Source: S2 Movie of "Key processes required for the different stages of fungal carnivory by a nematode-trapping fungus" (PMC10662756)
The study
The authors follow gene expression in the nematode-trapping fungus Arthrobotrys oligospora after exposure to the nematode Caenorhabditis elegans, then delete selected fungal genes and test the mutants with live worms.

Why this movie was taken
It shows C. elegans on the sso2 mutant, which lacks a plasma membrane t-SNARE (syntaxin) gene, made in a ku70 deletion background. Proteins of this family act in fusion of secretory vesicles with the plasma membrane. A companion movie shows the wild-type fungus. In the related assay, worms are first put on the fungus on low-nutrient agar for 24 h to induce traps, then fresh young adult worms are added; the paper does not say whether the movie used exactly these conditions. Single panel, light microscopy, no fluorescent marker. A printed clock, apparently h:min:s, runs from 00:00:02 to 00:02:05. Scale bar 500 µm. The large dark object in the first frame is not identified in the paper.

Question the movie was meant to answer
What happens to nematodes when they move over and touch this mutant fungus, and are they held or not?

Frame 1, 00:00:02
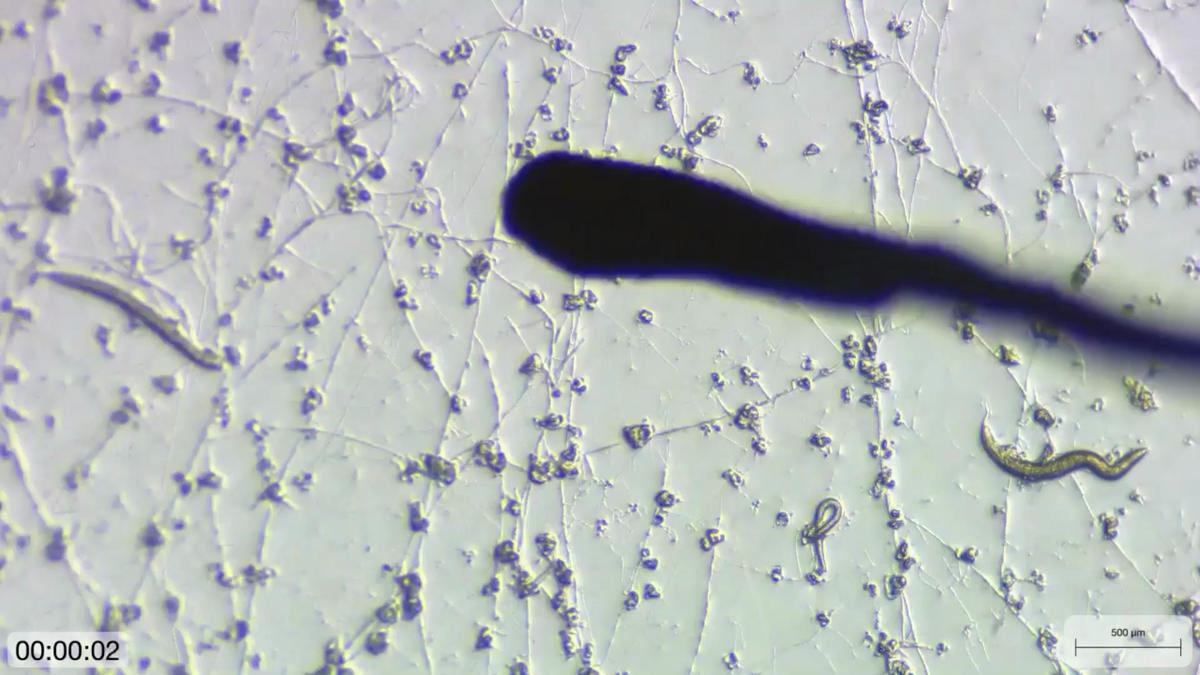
The *sso2* mutant of *Arthrobotrys oligospora* has spread a sparse web of thin hyphae over the agar, studded with compact looped clusters, most some 50-100 µm across, that fit its three-dimensional trapping nets. So losing this syntaxin does not prevent the fungus from building many traps, though one frame cannot show whether they are normal inside.

In the wild type, worm cues and scarce nutrients induce hyphae to branch, curve and fuse into loops. Trap cells coat themselves with adhesive, and a worm that brushes a loop sticks, struggles, and is later penetrated and digested. Glue components should reach the surface by exocytosis, with a plasma membrane t-SNARE pairing with vesicle SNAREs to drive fusion. If Sso2 serves that route, traps could look complete yet hold poorly, and moving worms test this directly.

Two large worms, each nearly 1 mm long and so adult-sized, lie among the traps. One is bent in the waves of crawling, while the other is nearly straight with one end against a trap cluster. A smaller, probably larval worm is folded into a tight loop. Whether any is held cannot be judged before they move. The dark silhouette is probably a worm pick delivering animals, so the encounter may be just beginning.

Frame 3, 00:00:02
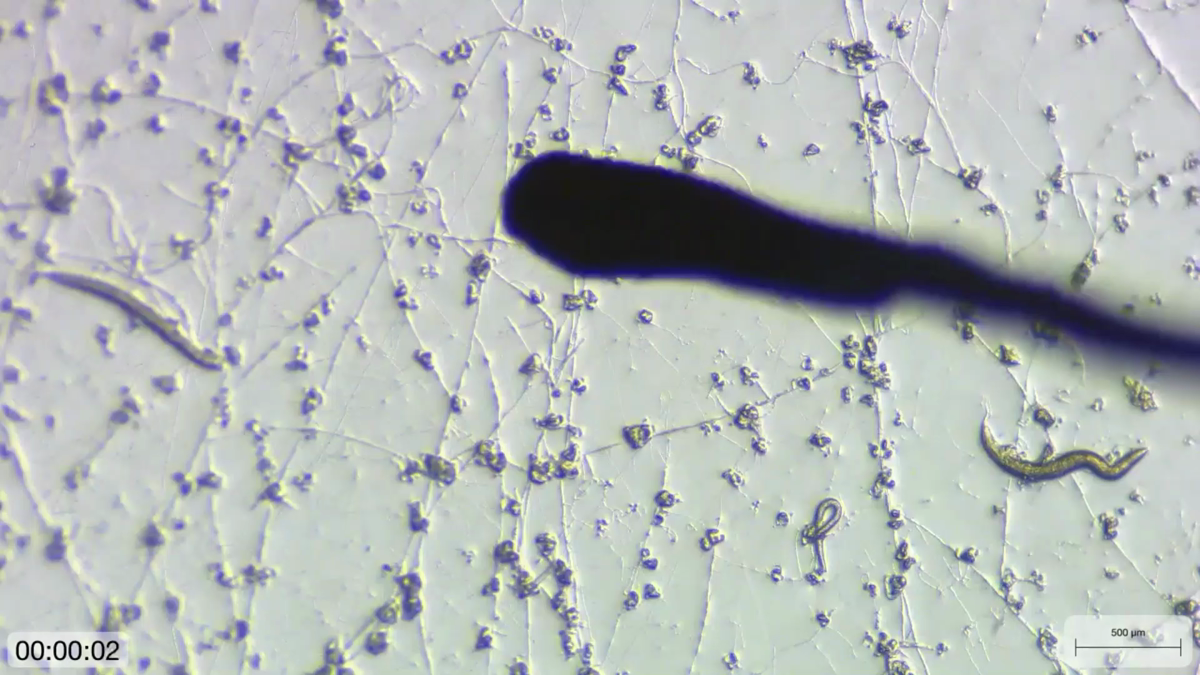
Neither the worms nor the fungus changed, and this carries no information about them, because the recording shows a new image only about once per second and the printed clock has not advanced. All three worms therefore keep their postures, including the adult bent in crawling waves and the one whose end lies against a trap cluster.

This stillness is not evidence of capture. A crawling *C. elegans* typically takes a second or more to complete one body bend, so even a free worm could look motionless over so short an interval. Whether the mutant's traps hold will show only when a worm pulls against one. A held worm should thrash about a fixed point of contact, whereas a worm on a poorly adhesive trap should slide past it.

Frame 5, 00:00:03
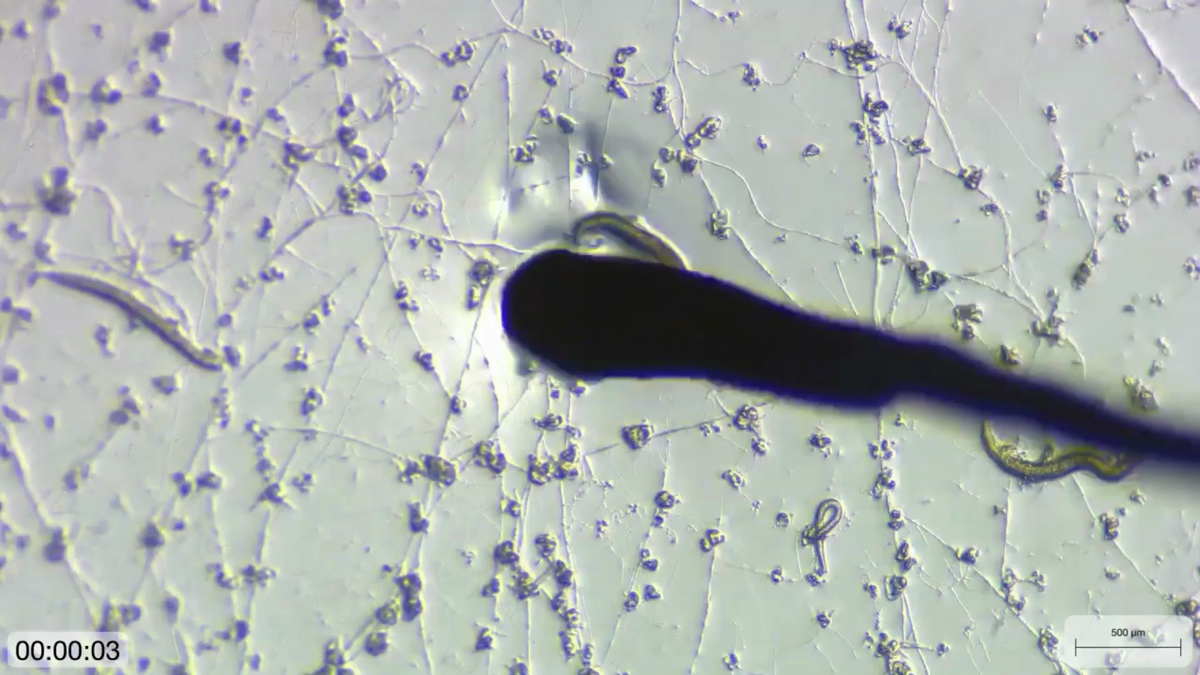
A fresh worm is reaching the mutant's trap field. As the dark tool shifts sideways, a large, curved worm comes into view along its edge, partly hidden and with its exposed end hooked. This supports the earlier guess that the tool is a pick delivering animals, though the worm may already have been lying beneath it. The agar beside it is now distorted, probably dented or wetted where the pick touched down.

The worm's position says nothing yet about trap adhesion, because the pick, or a film of moisture or transferred bacteria, could be holding it. The test starts once it crawls free and pushes against the loops nearby.

The other adults and the looped small worm have kept their postures for roughly a second, even with the pick moving near one adult. That could reflect a pause, earlier capture or poor health, and it is still too short to tell these apart.

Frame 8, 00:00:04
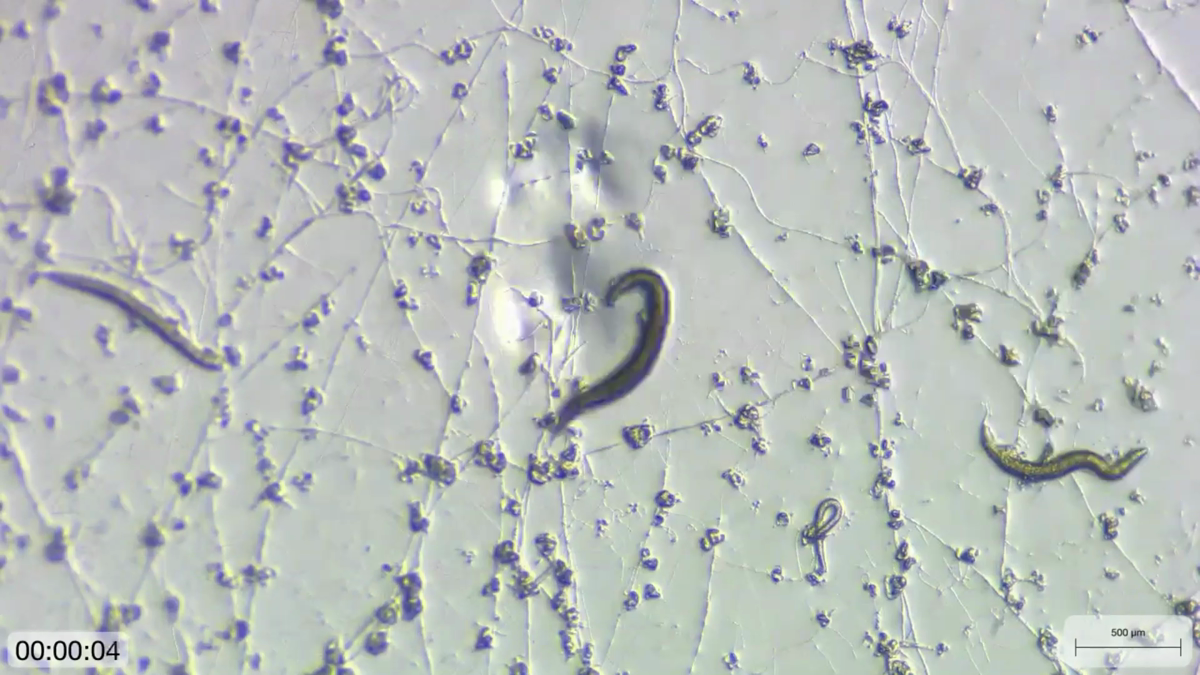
The pick has left an adult worm, a little over 1 mm long, among the mutant's traps, which strengthens the reading that it is delivering prey. The worm lies fully exposed, with one end curled into a hook and the other tapering toward a dense trap cluster. Since the last view it has shifted by several hundred micrometres and turned, more than *C. elegans* usually crawls in a second, so the withdrawing pick probably dragged or rolled it. This displacement therefore says nothing about whether the traps grip.

Trap clusters once hidden by the pick remain in place, so the worm has loops to push against on several sides. Contact at its tapered end is possible but unclear.

The adult now uncovered on the far side keeps the same bent posture, as do the straighter adult and the looped small worm. A roughly two-second pause still fits rest, ill health or earlier capture.

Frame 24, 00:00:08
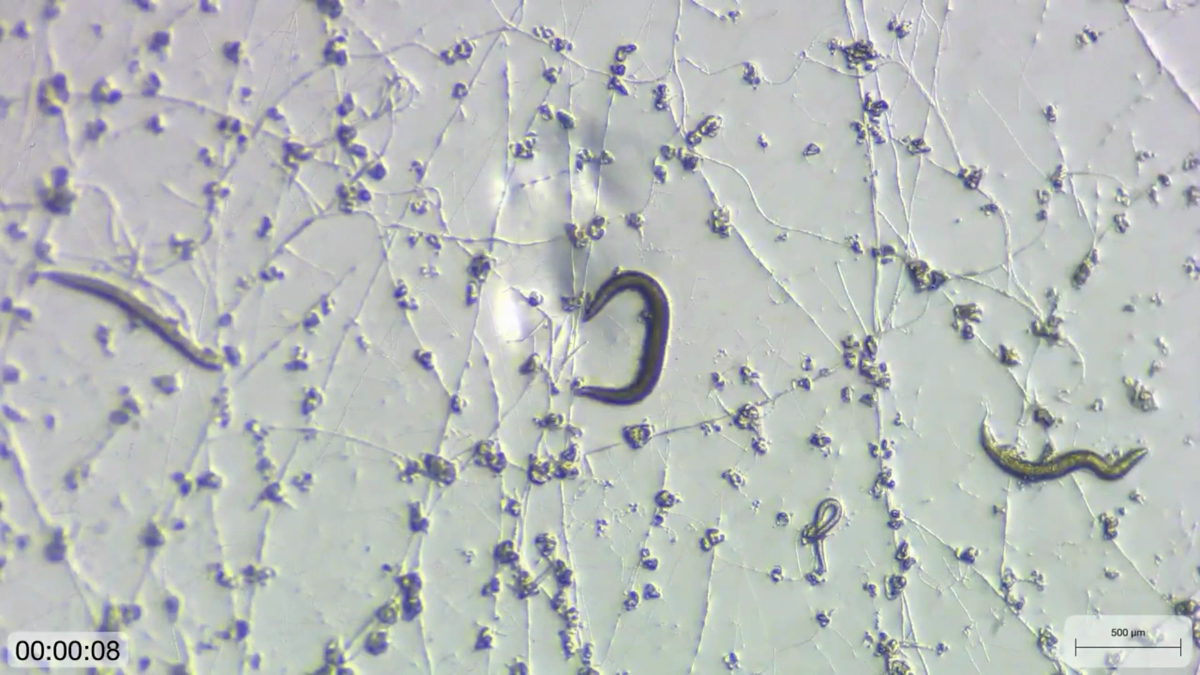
The delivered adult is alive and bending vigorously, and neither of its ends is firmly held by the mutant's traps so far. The end that was hooked uncurls within about a second and reaches several hundred micrometres to a trap cluster. It appears to touch this cluster, then draws back within another second or so and curls toward a second cluster. The opposite end also pulls away from its cluster, returns and withdraws again, leaving the worm in a C. Such quick releases fit weak adhesion, as expected if losing Sso2 limits glue secretion, but the contacts were brief and may have been glancing.

The midbody has barely travelled, so the worm is flexing in place rather than crawling away. Recovery from handling, a moisture film or an unseen attachment could explain this.

The other two adults and the small worm remain motionless after about six seconds, making a brief pause less likely. They may be worms from trap induction, now captured, moribund or dead.

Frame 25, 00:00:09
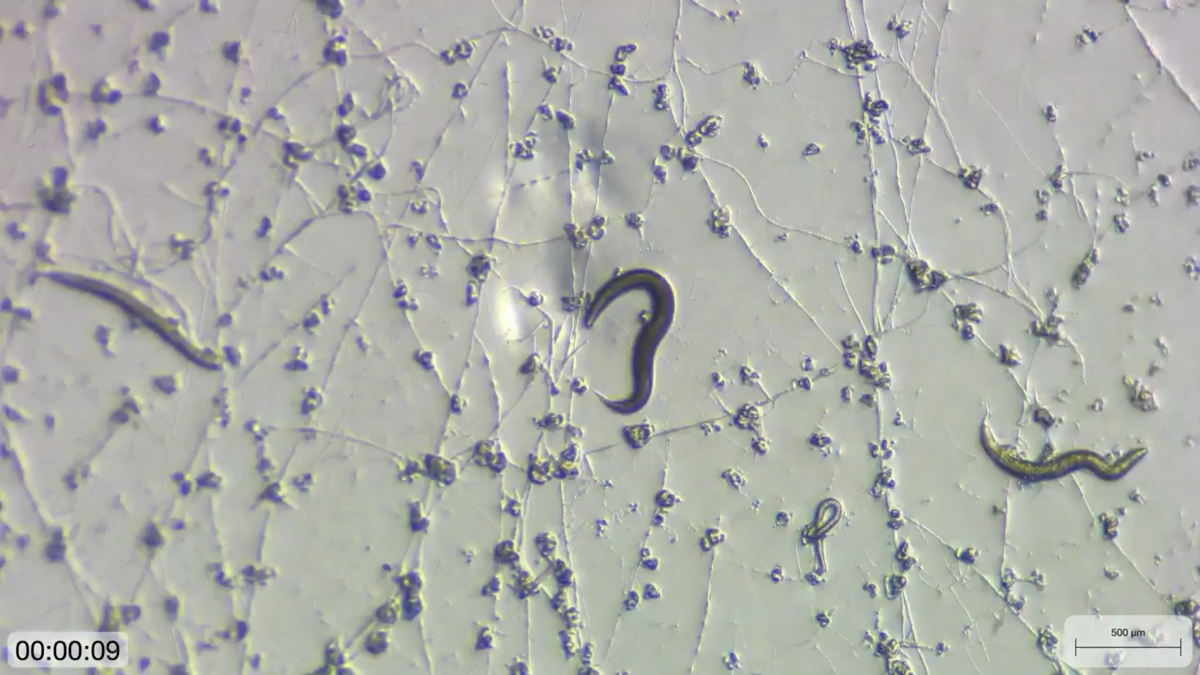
The delivered adult is trying to crawl: its simple C has become a question-mark shape as a second, opposite bend forms in its lower half. That is what *C. elegans* does when body-wall muscles contract alternately along its two sides, so neuromuscular drive looks intact about a second later.

The lower end now shows a thin, whip-like taper, which identifies it as probably the tail, with the blunter upper end the head. The body behind the tail has swung away from the trap, while the tail still points back toward it with its tip close by. A weak tether could draw it out this way, but an ordinary trailing tail would look much the same, so the earlier view that this end is free should stay provisional. The head has shifted only slightly beside its cluster.

Midbody flanks press against small trap clusters that stay in place, so the worm has contact but little net progress. The other three worms remain still.

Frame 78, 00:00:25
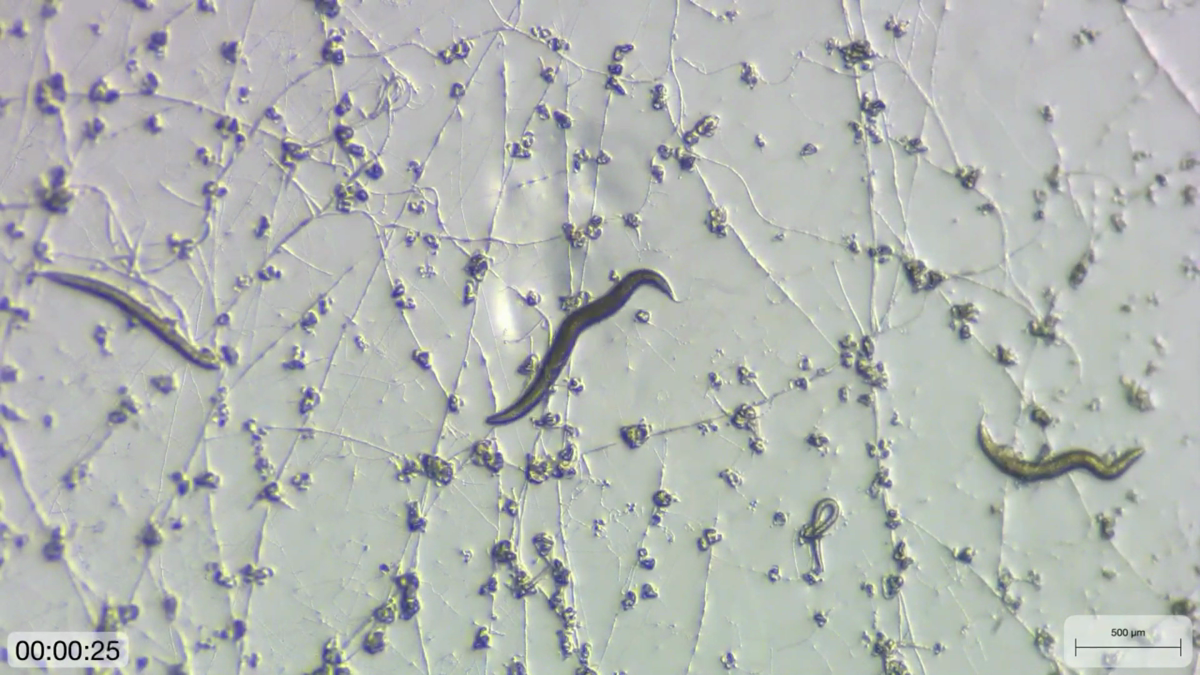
The delivered adult is now crawling head first through the mutant's traps, and so far they do not stop it. Over 16 seconds its head advances about 0.6 mm. After an early push, the head lingers beside a trap cluster for several seconds while the tail swings out and the body straightens. Then alternating bends carry the worm onward, with the whip-like tail following.

The tail swings far from the cluster it had pointed toward, so the possible tether there can be dropped. Flanks and head pass over or against several clusters without the body pivoting about a fixed contact, which fits weak adhesion, probably because too little glue is exocytosed without Sso2. The head's delay could still reflect brief sticking, and the net pace, roughly 40 µm/s, is slow for *C. elegans*, although reorienting, handling or mild drag could each explain that.

The other three worms remain motionless after more than 20 seconds, making capture, severe weakness or death more likely than rest.

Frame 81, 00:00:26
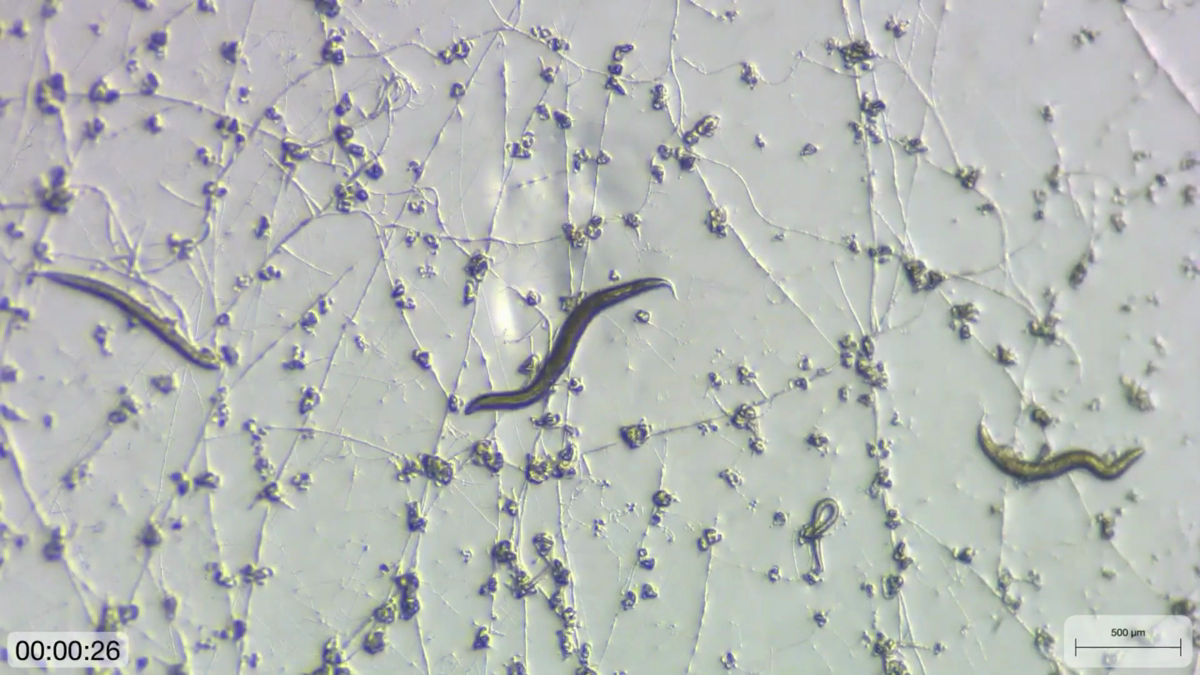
The delivered adult makes another head-first push through the mutant's traps. Its blunt head swings and extends roughly 0.1 mm within about a second, ending almost against a small trap cluster on a neighbouring hypha. The anterior bends as the hooked rear opens out, as expected when body-wall muscles contract on one side and relax on the other.

The whip-like tail tip hardly shifts, so much of this movement is a change of posture, not travel. No trap cluster is visible at the tip, which makes a trap anchor there unlikely, although an unseen hypha or moisture could add drag.

The midbody still lies among several clusters. Those contacts do not prevent bending, but the body has moved too little past them to show whether they slow it. The better adhesion test comes next: whether the head leaves the new cluster freely. The other three worms remain still.

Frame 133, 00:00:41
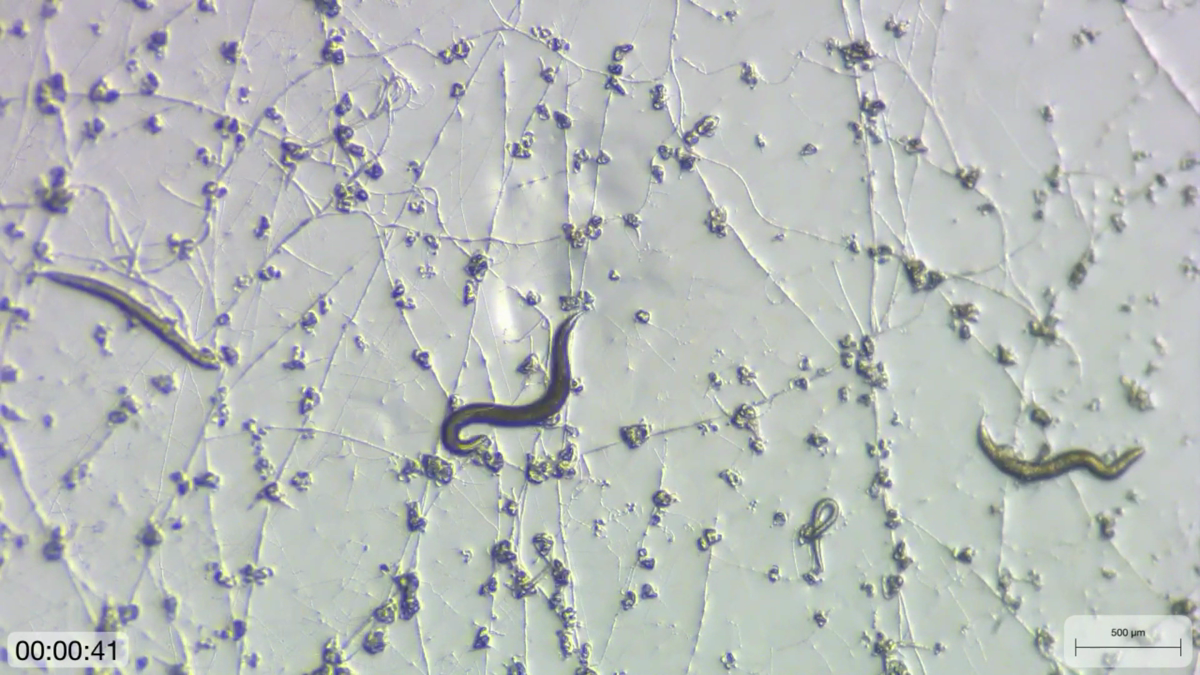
The delivered adult passes the adhesion test set up earlier, then backs up sharply. Its head leaves the small cluster within about two seconds and slides past a denser group. The body nearly stops at about 31-33 s while the tail lies against fine hyphae below a cluster, then pulls on. That could be brief sticking, but by 37 s both ends have moved roughly 1.1-1.2 mm despite repeated contacts. This strengthens the case that the mutant's traps grip poorly, probably because too little adhesive reaches their surface.

Without another obvious pause, the worm then moves tail first by about 0.8-0.9 mm in some three seconds, and by 41 s its head folds into a hairpin beside the dense clusters. This resembles the reversal and deep turn by which *C. elegans* reorients, often after nose touch or an aversive chemical; the trigger here is unknown.

Fine hyphae are pulled out of line as the tail passes, and a thin line runs from them to the tail tip at the farthest point, so the tail may have dragged a strand or left a track. A recoiling tether could add to the backward movement, but the coordinated body bends and fold favour a reversal. Whether the folded head comes free of the clusters is the next test. The other three worms remain still.

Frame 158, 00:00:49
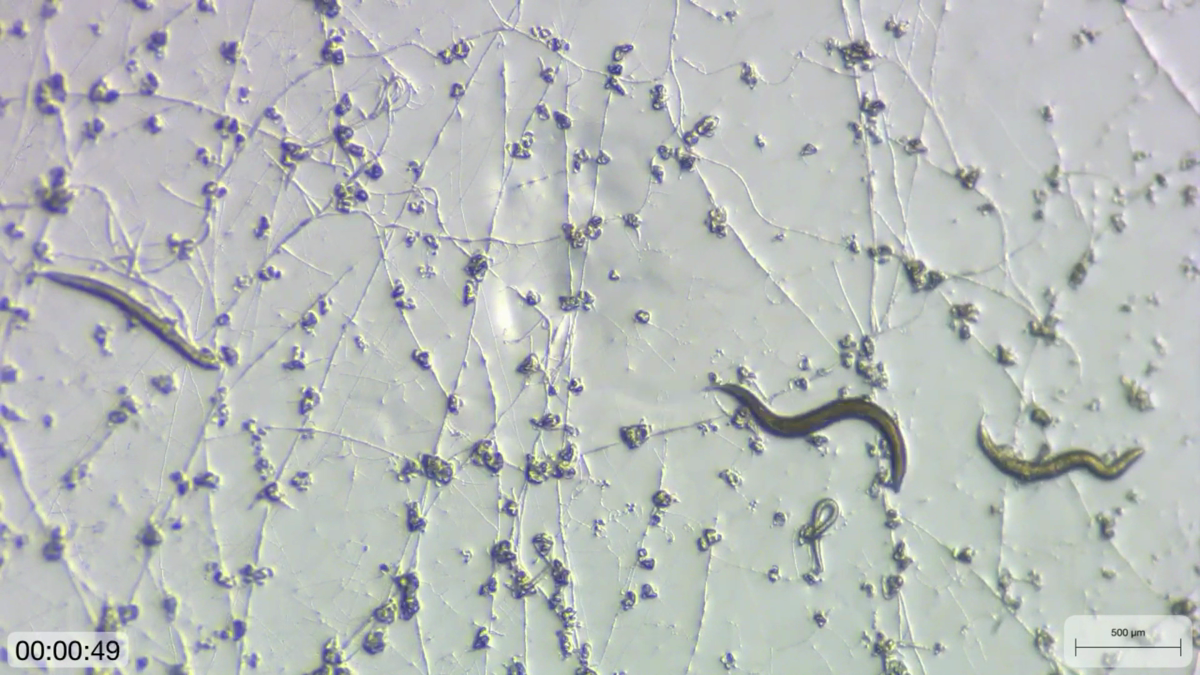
The delivered adult completes a deep reorienting turn and crawls away from the dense trap clusters, so its folded head passes the test set in the last note. Within about a second the head slides back alongside its own body, then leads out in the new direction while the tail curls round and follows. This supports a reversal followed by an omega-like turn, not recoil from a tether.

Regular body bends then carry the worm about 1.4 mm in five seconds. At roughly 280 µm/s, this is at or slightly above the averages of about 120-250 µm/s reported in most studies of *C. elegans* on agar without bacteria (PMC2373883). Its earlier slowness therefore probably reflected handling or reorientation more than trap drag. Head, flanks and tail all pass clusters without lasting arrest, strengthening the case for weak adhesion, though the glue itself is not visible.

The clusters stay largely in place, but fine hyphae remain disturbed where the tail passed. The head now meets another trap-bearing strand. The other three worms remain still.

